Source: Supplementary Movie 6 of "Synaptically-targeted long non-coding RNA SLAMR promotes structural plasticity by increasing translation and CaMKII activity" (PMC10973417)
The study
The authors study a mouse long non-coding RNA, SLAMR, in hippocampal neurons and in memory. For live imaging they tag it with 32 MS2 RNA hairpins, which are bound by MS2 coat protein (MCP) fused to GFP, so that tagged RNA can be followed as fluorescent particles.

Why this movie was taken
To compare full-length SLAMR with two shortened versions in cultured rat primary hippocampal neurons (15 days in vitro). Three labelled strips, each a dendrite: top, MS2-SLAMR (full length); middle, MS2-SLAMRΔ92-289 (nucleotides 92-289 deleted); bottom, MS2-SLAMRΔ898-1130 (nucleotides 898-1130 deleted). The single MCP signal appears dark on a light background (apparently inverted grey). Spinning disc confocal, about 1 frame per second for 5 min; 300 frames, played at 30x real time. Dendrite length shown is 100 µm. No clock or scale bar is printed, and the direction of the cell body is not stated.

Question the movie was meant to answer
How does the MCP-labelled signal behave over time in each dendrite, and does it differ between the three constructs?

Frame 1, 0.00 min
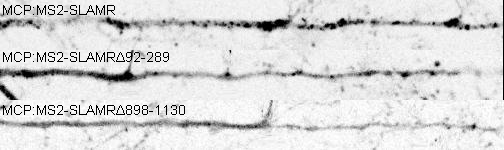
Dendrites carry selected RNAs far from the nucleus by packing them with RNA-binding proteins into granules, which kinesin and dynein haul along microtubules, with long pauses between runs; this is known from other neuronal RNAs. Here each neuron makes a SLAMR transcript carrying 32 MS2 hairpins. Many MCP-GFP molecules can crowd onto one RNA, so a particle stands out, whereas unbound MCP-GFP would spread through the cytoplasm. Deleting nucleotides 92-289 or 898-1130 tests whether those stretches are needed for entering granules, travelling or docking, perhaps by recruiting adaptor proteins.

At the start, full-length SLAMR signal is already spread along the whole 100 µm as closely spaced puncta, with larger accumulations at a few sites, some where side processes seem to leave the shaft. These may be several granules gathered together. The Δ92-289 dendrite has a smoother shaft signal, densest up to a branch, with scattered puncta beyond it. The Δ898-1130 dendrite is the most evenly filled, fading sharply past its branch, with only a few weak puncta farther along. That smooth fill is probably mostly MCP-GFP not held in bright granules, although expression level and dendrite thickness could also contribute. With one dendrite per construct and no motion yet, transport cannot be judged; the coming frames must separate moving granules from parked ones.

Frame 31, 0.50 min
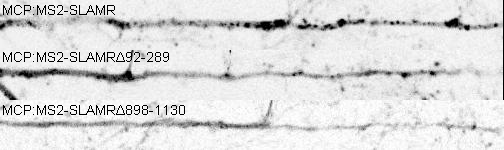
SLAMR granules are already travelling, including one that lacks nucleotides 92-289. In that dendrite a compact punctum starts about 6 µm beyond the first branch and closes on it by roughly 5 µm within 0.2 min, at about 0.4 µm/s, until it is lost in the bright branch base. A directed shift at that speed is most likely motor-driven. The thick shaft lies on the branch side, so it was probably heading toward the cell body. The main distal puncta stay parked.

The full-length dendrite carries traffic both ways through the crowded stretch just beyond its central cluster. Between 0.17 and 0.30 min one granule seems to run about 7 µm away from the cluster, and at 0.25–0.35 min another runs about 6 µm toward it, each near 1 µm/s, the average run speed of β-actin RNA particles in hippocampal dendrites (PMC10946522). Crowding makes identity uncertain where they meet. The large accumulations hold their places, so docked and moving granules coexist.

The Δ898-1130 dendrite remains mostly smooth, with no clear run. Shaft signal weakens in all three dendrites, more likely by bleaching than RNA loss.

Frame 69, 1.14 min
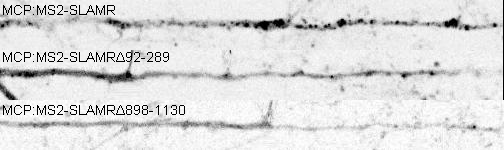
A Δ898-1130 granule now makes a long, fast run, so this transcript can be packed into a bright particle and hauled. A compact punctum enters from the far end of the dendrite at 0.74 min and travels about 19 µm toward the branch by 1.07 min, at a steady 0.9 µm/s, passing the fixed distal punctum without stopping. It then halts abruptly in the thin shaft, some 26 µm short of the branch. Since the thicker shaft lies beyond the branch, the run was probably inward. Dendritic microtubules point both ways (PMC5746200), so direction alone does not name the motor. Elsewhere this dendrite stays smooth and dims.

Full-length SLAMR keeps its large clusters docked while granules run between them in both directions. Signal shifts about 8 µm toward the outermost cluster at 0.57–0.85 min, and one granule leaves the cluster beyond the central one, heading farther out by about 5 µm at 0.89–1.04 min. Another comes off the central cluster at about 0.85 min and runs toward the lower side process at 0.7 µm/s, still moving at 1.14 min. Such passing traffic explains some of the brief puncta in the sparser shaft. The Δ92-289 puncta stay parked.

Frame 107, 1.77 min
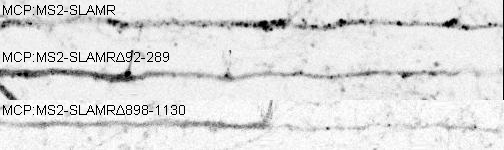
A second Δ898-1130 granule sets out, this time in the opposite direction. It emerges from the branch base at 1.51 min and moves steadily outward along the thin shaft, reaching about 12 µm from the branch by 1.77 min at 0.7–0.8 µm/s, a typical motor speed. The granule that ran inward earlier is still parked ahead of it, and creeps about 1 µm toward the branch after 1.5 min. The same thin dendrite therefore supports transport both ways, and losing nucleotides 898-1130 does not prevent either.

In the full-length dendrite, the granule travelling from the central cluster reaches the accumulation at the lower side process at about 1.40 min, after more than 20 µm at roughly 0.7 µm/s. From 1.51 min a granule comes out of that accumulation's other side, moves 3 µm and parks by 1.66 min. It may be the same one having passed through, but it cannot be followed inside. Another granule, between the central and outermost clusters, creeps about 3 µm over half a minute, far slower than a motor run. The large clusters stay docked, and the main Δ92-289 puncta stay parked.

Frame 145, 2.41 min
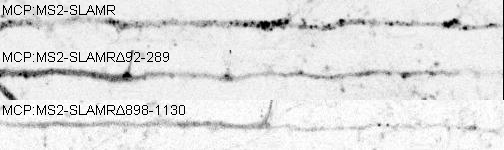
Two Δ898-1130 granules that came from opposite ends of the dendrite now stop almost face to face. The outward one keeps running at about 0.75 µm/s and halts at 2.03 min, after some 23 µm from the branch, while the inward one has been parked there since before it arrived. They stay about 1.5 µm apart through 2.41 min, neither merging nor passing. They may have met a shared anchor or a microtubule obstacle, since each stopped abruptly at the same place.

The Δ92-289 dendrite releases a docked granule. A punctum parked midway along the distal shaft since the start leaves at 1.94 min, pauses near 2.1 min after about 3 µm, then runs toward the branches at about 0.5 µm/s or faster and nears the second side process at 2.41 min. Its old site stays empty, so docking here is reversible.

In the full-length dendrite, one granule sets out from the central cluster at 1.97 min and is still running outward at about 0.7 µm/s at 2.41 min. Another approaches the cluster from the lower side process after 2.2 min. The cluster stays docked, though its outermost granule shifts about 1 µm toward the side process around 1.9–2.0 min.

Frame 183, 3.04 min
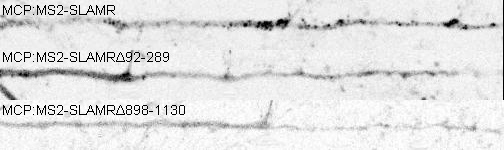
The Δ92-289 granule that left its dock keeps travelling inward. It passes the second side process at about 2.42 min without being captured, although another granule stays parked there. It covers about 17 µm by 3.04 min at roughly 0.5 µm/s, reaching the thin shaft only 3 µm short of the first branch. So steady a run over this distance is best explained by a microtubule motor. The thicker shaft ahead suggests travel toward the cell body, though mixed microtubule polarity in dendrites leaves dynein or kinesin possible. Nucleotides 92-289 are therefore dispensable for long-range movement.

The two Δ898-1130 granules remain face to face. The one that came from the far end stays bright and fixed through 3.04 min, while its branch-side partner fades in place, more likely by bleaching, focus or loss of RNA than by a run, since nothing is seen leaving.

In the full-length dendrite, the granule running outward from the central cluster stops at about 2.5 min after 22 µm, and the one arriving from the lower side process merges into the puncta at the cluster's near end. A third granule starts creeping outward near 2.9 min at only 0.1–0.2 µm/s. The large clusters stay docked.

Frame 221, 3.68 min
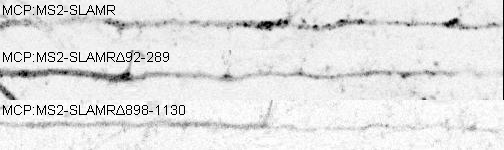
The Δ92-289 granule passes the first branch instead of joining the cluster there. It waits about 3 µm short of the branch until 3.16 min, crosses the base at about 3.24 min and reappears in the thick shaft beyond, where it is about 12 µm past the branch by 3.66 min, still at roughly 0.5 µm/s. A local accumulation is therefore not an obligatory trap, and a granule can pause next to one and move on. Other MS2-tagged RNAs also interrupt and resume transport in dendrites (PMC6639396).

Full-length granules rearrange within the central docking site. At 3.04 min the cluster is two clumps; by 3.26 min signal bridges much of the gap, while the outermost punctum and the granule just outside hardly move, so this is probably shuffling around a shared anchor rather than drift. At 3.11–3.34 min the granule parked beyond the lower side process returns 3 µm into that accumulation, reversing its earlier direction. From 3.51 min another runs from the sparser shaft toward the central cluster at about 0.85 µm/s, and near 3.6 min one sets off toward the outermost cluster.

In the Δ898-1130 dendrite the far-end granule stays parked, its partner faint.

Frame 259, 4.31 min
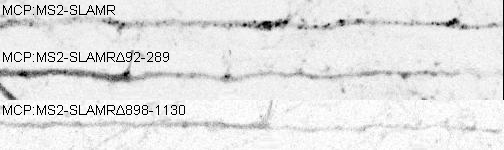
The outermost full-length cluster now exchanges granules with the shaft. One granule that started just beyond the central cluster runs about 19 µm to it at 0.8 µm/s, and a second, parked midway until 3.73 min, sets off ahead of it; both reach its edge by 4.0 min. At 4.11–4.30 min one comes back out and parks 2–3 µm away, and at 4.10–4.25 min another leaves on the far side. Departures so soon after arrivals suggest granules pass through or trade places here, but they cannot be followed inside the cluster. The site itself never moves, so it behaves like a way station rather than a fixed deposit. A third run ends at the granule just outside the central cluster at about 3.83 min.

The Δ92-289 granule parks in the thick shaft about 13 µm past the first branch from 3.72 min onward. The branch-base cluster fluctuates in width around a persistent core, with no net redistribution.

In the Δ898-1130 dendrite, the granule parked since about 1.8 min starts outward again, away from the branch, creeping 1.6 µm between 3.71 and 4.18 min before it is lost. That is too slow for an ordinary motor run.

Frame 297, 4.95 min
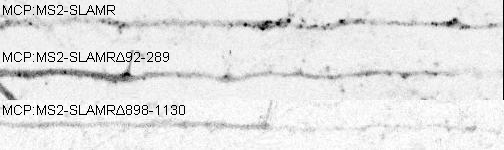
Full-length SLAMR granules make small, separate moves within the central docking site, while the site itself holds. Between 4.41 and 4.53 min the outermost granule shifts about half a micrometre into the mouth of the side process and stays there. A granule on the cluster's lower edge creeps roughly 1 µm the opposite way by 4.95 min, far slower than a motor run. The granule just outside stays fixed, which argues against whole-dendrite drift; tethered motion or brief motor tugs could explain both. Elsewhere one granule runs about 7 µm inward from the dendrite's outer end to the puncta beside the outermost cluster at 4.77–4.88 min, near 1 µm/s.

In the Δ898-1130 dendrite a punctum settles at 4.35–4.40 min about 2.5 µm farther out than the creeping granule was last seen, probably the same one after a short hop. In the Δ92-289 dendrite the granule that ran inward stays parked in the thick shaft, and the one at the second side process flickers in place.

Over five minutes all three RNAs form both parked granules and granules that run for many micrometres, in both directions where runs are plentiful enough to judge. Full-length SLAMR shows the most particles and runs, but expression may differ and each construct has only one dendrite.

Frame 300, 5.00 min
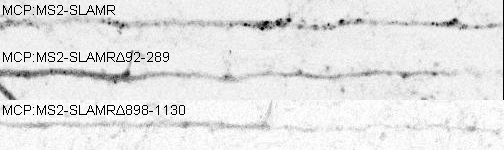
One full-length granule is still on the move in the last three seconds. It separates from the puncta just beyond the outermost cluster after 4.95 min and is about 2 µm farther out at 5.00 min, a pace within the range of a motor run. Another granule had run inward to that same spot only seconds earlier, so this may be one granule pausing and turning back, although it could not be followed while among the puncta. The central cluster, with its outermost granule in the mouth of the side process, and the other docked sites do not move.

In the thick shaft of the Δ92-289 dendrite, compact puncta hold their positions within the smooth signal. One of them is the granule that travelled in from the distal shaft, so a bright mobile particle can look faint against dense MCP-GFP. Counts of bright granules are therefore partly a contrast effect in thick shafts. The first branch-base cluster is paler but has not moved, so focus or noise could explain that. The Δ898-1130 dendrite remains faint, with its displaced punctum still parked.

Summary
Neurons send selected RNAs into dendrites in granules that motors haul along microtubules and that pause or dock for long periods; this is known from other RNAs. Here MCP-GFP marks tagged SLAMR. Full-length SLAMR formed many bright granules and large clusters near side processes that stayed docked from 0 to 5 min, while at least ten runs of 3–22 µm passed between them in both directions at about 0.4–1 µm/s (for example 0.87–1.40, 1.97–2.49 and 3.61–4.01 min). In the Δ92-289 dendrite one granule left its dock at 1.94 min, travelled about 45 µm toward the thick shaft with two short pauses, passed the first branch at 3.24 min and parked from 3.72 min; another ran inward at 0.0–0.2 min. In the Δ898-1130 dendrite one granule ran 19 µm inward (0.74–1.07 min) and a second ran 23 µm outward (1.51–2.03 min), and both stopped about 1.5 µm apart. The first crept outward again after 3.7 min. Shaft signal fell by about 35–50%, most in Δ898-1130, probably largely through bleaching.

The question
The movie answers this partly. All three RNAs form particles that park and particles that run, at similar speeds, so neither deletion abolishes granule formation or transport. The dendrites differ in pattern: full-length is crowded with granules, clusters and runs; Δ92-289 combines smooth shaft signal with mostly parked granules and two clear inward travellers; Δ898-1130 is the smoothest, with two clear travellers in opposite directions. The run count is not corrected for the number of particles, so it does not rank motility. In a companion movie of the study MCP alone fills a dendrite smoothly with no moving particles, which supports reading the puncta as tagged RNA. In another, a Δ898-1130 dendrite carries many bright puncta, so the near absence here is not a constant effect of that deletion. One dendrite per construct and unknown expression limit attribution to the deleted sequences.

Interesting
1. Docking is reversible and clusters are not obligatory traps. A Δ92-289 granule parked for almost two minutes left abruptly, then passed a side process and a cluster-bearing branch. I am confident of the path. What triggers release is unknown; labelling synapses and mitochondria, with local stimulation, could show whether departures follow activity.

2. The outermost full-length cluster received two granules by 4.0 min and emitted granules on both sides at 4.1–4.3 min, while the central cluster rearranged in place. This suggests loosely held way stations that exchange granules. Arrivals and exits are clear, but identity inside the cluster is not. Photoconverting an arriving granule would test it.

3. Two Δ898-1130 granules from opposite directions stopped at the same place, neither passing nor merging, and one later left the way it had come. A shared obstacle or anchor could do this; coincidence cannot be excluded with one case. Imaging microtubules and organelles with the RNA, over many dendrites, could show whether such stops recur at particular structures.

